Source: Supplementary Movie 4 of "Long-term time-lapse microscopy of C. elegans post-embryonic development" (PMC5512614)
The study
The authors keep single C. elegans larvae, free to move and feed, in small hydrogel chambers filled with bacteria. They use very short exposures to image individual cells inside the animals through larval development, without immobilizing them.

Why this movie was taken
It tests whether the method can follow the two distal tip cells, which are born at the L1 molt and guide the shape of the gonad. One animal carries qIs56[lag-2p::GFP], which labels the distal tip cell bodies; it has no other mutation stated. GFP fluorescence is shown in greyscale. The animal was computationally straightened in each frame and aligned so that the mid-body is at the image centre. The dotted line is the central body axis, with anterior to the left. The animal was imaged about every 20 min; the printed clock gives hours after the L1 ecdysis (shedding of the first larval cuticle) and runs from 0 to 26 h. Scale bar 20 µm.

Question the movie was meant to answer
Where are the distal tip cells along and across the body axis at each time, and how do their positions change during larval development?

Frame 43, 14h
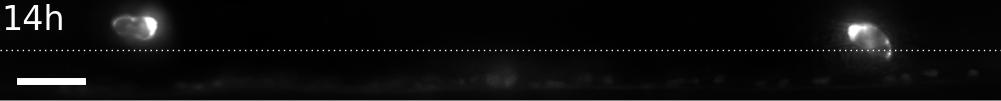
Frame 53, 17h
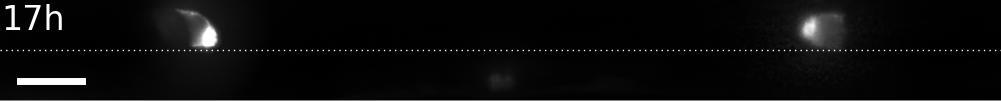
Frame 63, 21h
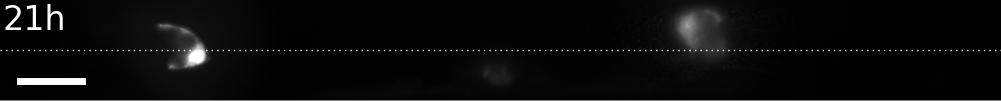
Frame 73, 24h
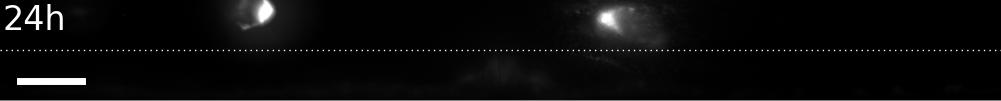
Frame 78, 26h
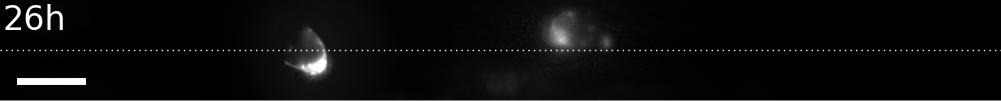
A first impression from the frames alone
The unequal return looks like one anterior displacement of both arm tips at about 17-19 h, followed by near-equal speeds, rather than a persistently slow anterior DTC. Seen (rough contact-sheet measurements): from 15 to 17 h the two DTCs are at comparable distances from the ventral mid-body pair. Between frames 53 and 58 the anterior DTC moves about 12 µm outward while the posterior moves about 23 µm inward, so both shift anteriorly. Their midpoint moves about 17 µm anterior of the landmark and stays anterior of it to the end, despite later swings. From frame 58 to 78 each closes by a similar amount (roughly 44 µm anterior, 49 µm posterior). This revises the notes' reading of a generally slower anterior DTC. Established: at standard growth rates the L3 molt would fall near this window, but no molt is visible here. Inference: the dorsal gonad, or the ventral landmark, may have slid or grown relative to the other around that molt, leaving unequal reach without different motility. Lasting posture bias or a twist is the main alternative.

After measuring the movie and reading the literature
Front gonad tip lags; no single jump
In this one worm the front gonad tip comes back toward mid-body more slowly than the rear tip, and measuring every frame shows a gradual, noisy divergence rather than one forward jump of both tips, although whether the cell itself or the whole tissue moved cannot be told from the movie.

The decisive test of cause cannot be run here: relative to one ventral landmark, a gonad that slides gradually and an anterior arm that elongates more slowly look the same. A second landmark failed and the raw images are not available. What follows concerns one animal and two cells.

In L4 the distal tip cells (DTCs) lead the gonad arms back over the dorsal side. The first reader proposed that both tips jumped forward together at 17-19 h, perhaps around the L3 molt, and then closed at nearly equal speeds.

The asymmetry is real. Reach is nearly equal at 15-17 h, and from frame 54 the midpoint lies anterior of the landmark in 25 of 25 frames, ending about 20-25 µm away. The jump is literally present between frames 53 and 58, but depends on them: the anterior cell moves 12.7 µm outward from frame 53, 0.2 µm from frame 52, and about 2 µm with three-frame averages, while the posterior keeps closing. The proposed model, equal speeds plus one step, fits worse than a straight drift (BIC 115.9 at best against 102.0). The same test recovered an injected 17 µm step in 300 of 300 simulations and invented none in 300. Later speeds differ overall, 5.3±0.6 versus 8.8±0.6 µm/h over 58-78.

Some results favour the reader. Speeds match over frames 58-70, and a smaller step of 7.0±2.4 µm on top of the drift improves the fit by about 4.5 BIC units if its time is taken as given; once the search is charged, little remains.

The molt fails on timing: Fig. 3b puts this animal's L3 to L4 change between 13 and 14 h. Roll or flipping is likely near frame 58 and may inflate the excursion, but which side faces the objective explains little of the lasting offset. An unc-6 animal, a weak control, shows no lasting anterior offset.

The source paper plots this animal's unequal return (Fig. 3c) and reports greater anterior variability among ten wild types. Its wild-type anterior tracks fan out without an evident shared step. Nearest other opened papers measure gonad length or distance to the vulva without this comparison in the passages read.

Conclusion: a genuine but already plotted asymmetry, gradual rather than a single jump. Seen: positions and their drift. Inferred: slower anterior elongation (about 60%), with gradual sliding the main untested rival (about 20%).

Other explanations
1. One common anterior displacement around the L3 molt. For: the 53-58 frames; equal speeds in 58-70. Against: Fig. 3b changes from L3 to L4 between its 13 h and 14 h rows for this animal, and wild-type ecdysis bars lie about 13-15 h, so 17-19 h is hours later; model fits. Molt version about 2%; a smaller (about 7 µm) common shift in L4 about 12%.

2. Gradual sliding of gonad relative to body wall, or of the vulva relative to the gonad. For: equivalent to unequal speed in these data; A and P frame-to-frame changes anticorrelated (r=-0.39). Against: nothing decisive. My patch measurement scattered over 21-49 µm (posterior) and -21 to -38 µm (anterior) at contrast mostly 1-3 grey levels, so it cannot say whether the landmark slid; the by-eye steadiness in a check does not count. About 20%.

3. Posture, roll, hand-drawn axis or motion between slices. For: Methods admit movement between slices and manual axes; the sharper DTC switches side at frame 58, suggesting a roll or flip; detrended midpoint correlates with posterior D-V position (0.49). Against as cause of the lasting offset: side proxy -2.2±1.6 µm per log unit, while time slope stays -2.6±0.23 µm/h. Likely source of jitter and perhaps of part of the jump; about 6% for the offset.

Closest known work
PMC5512614 (source, opened): nearest. Same animal, same unequal tracks, greater anterior variability stated; differs only in not computing a midpoint.
PMC9434325 (opened, passages): same qIs56 marker; total DTC-to-DTC gonad length, faster growth after the late-L3 turn; no separate anterior/posterior reach in the passages read.
PMC11488634 (opened, passages): DTC-to-vulva distance in L4 and adult, variable stopping; no anterior/posterior comparison of this kind in the passages read.
PMC12265568 (not opened; abstract): LIN-42 timing of the DTC turn.
Four searches showed no paper on anterior versus posterior return speed; they cover titles and abstracts only. Left as new: only the midpoint measurement, which does not show the proposed step.

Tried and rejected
- Single step, two steps, plateau-ramp, with three definitions of DTC position: all worse than a line; line-plus-step only marginally better.
- Ventral patches as a second landmark: failed, too faint and scattered; my earlier claim that they stay put is withdrawn.
- Near/far-side proxy: 1.4 standard errors.
- Bends in the anterior track: two bends beat a line by 2.9 BIC units only.
- Image centre as reference: same midpoint within about 5 µm, but the image is aligned to mid-body, so not independent.
- Not possible: curvature or roll correction, since raw images are not supplied.

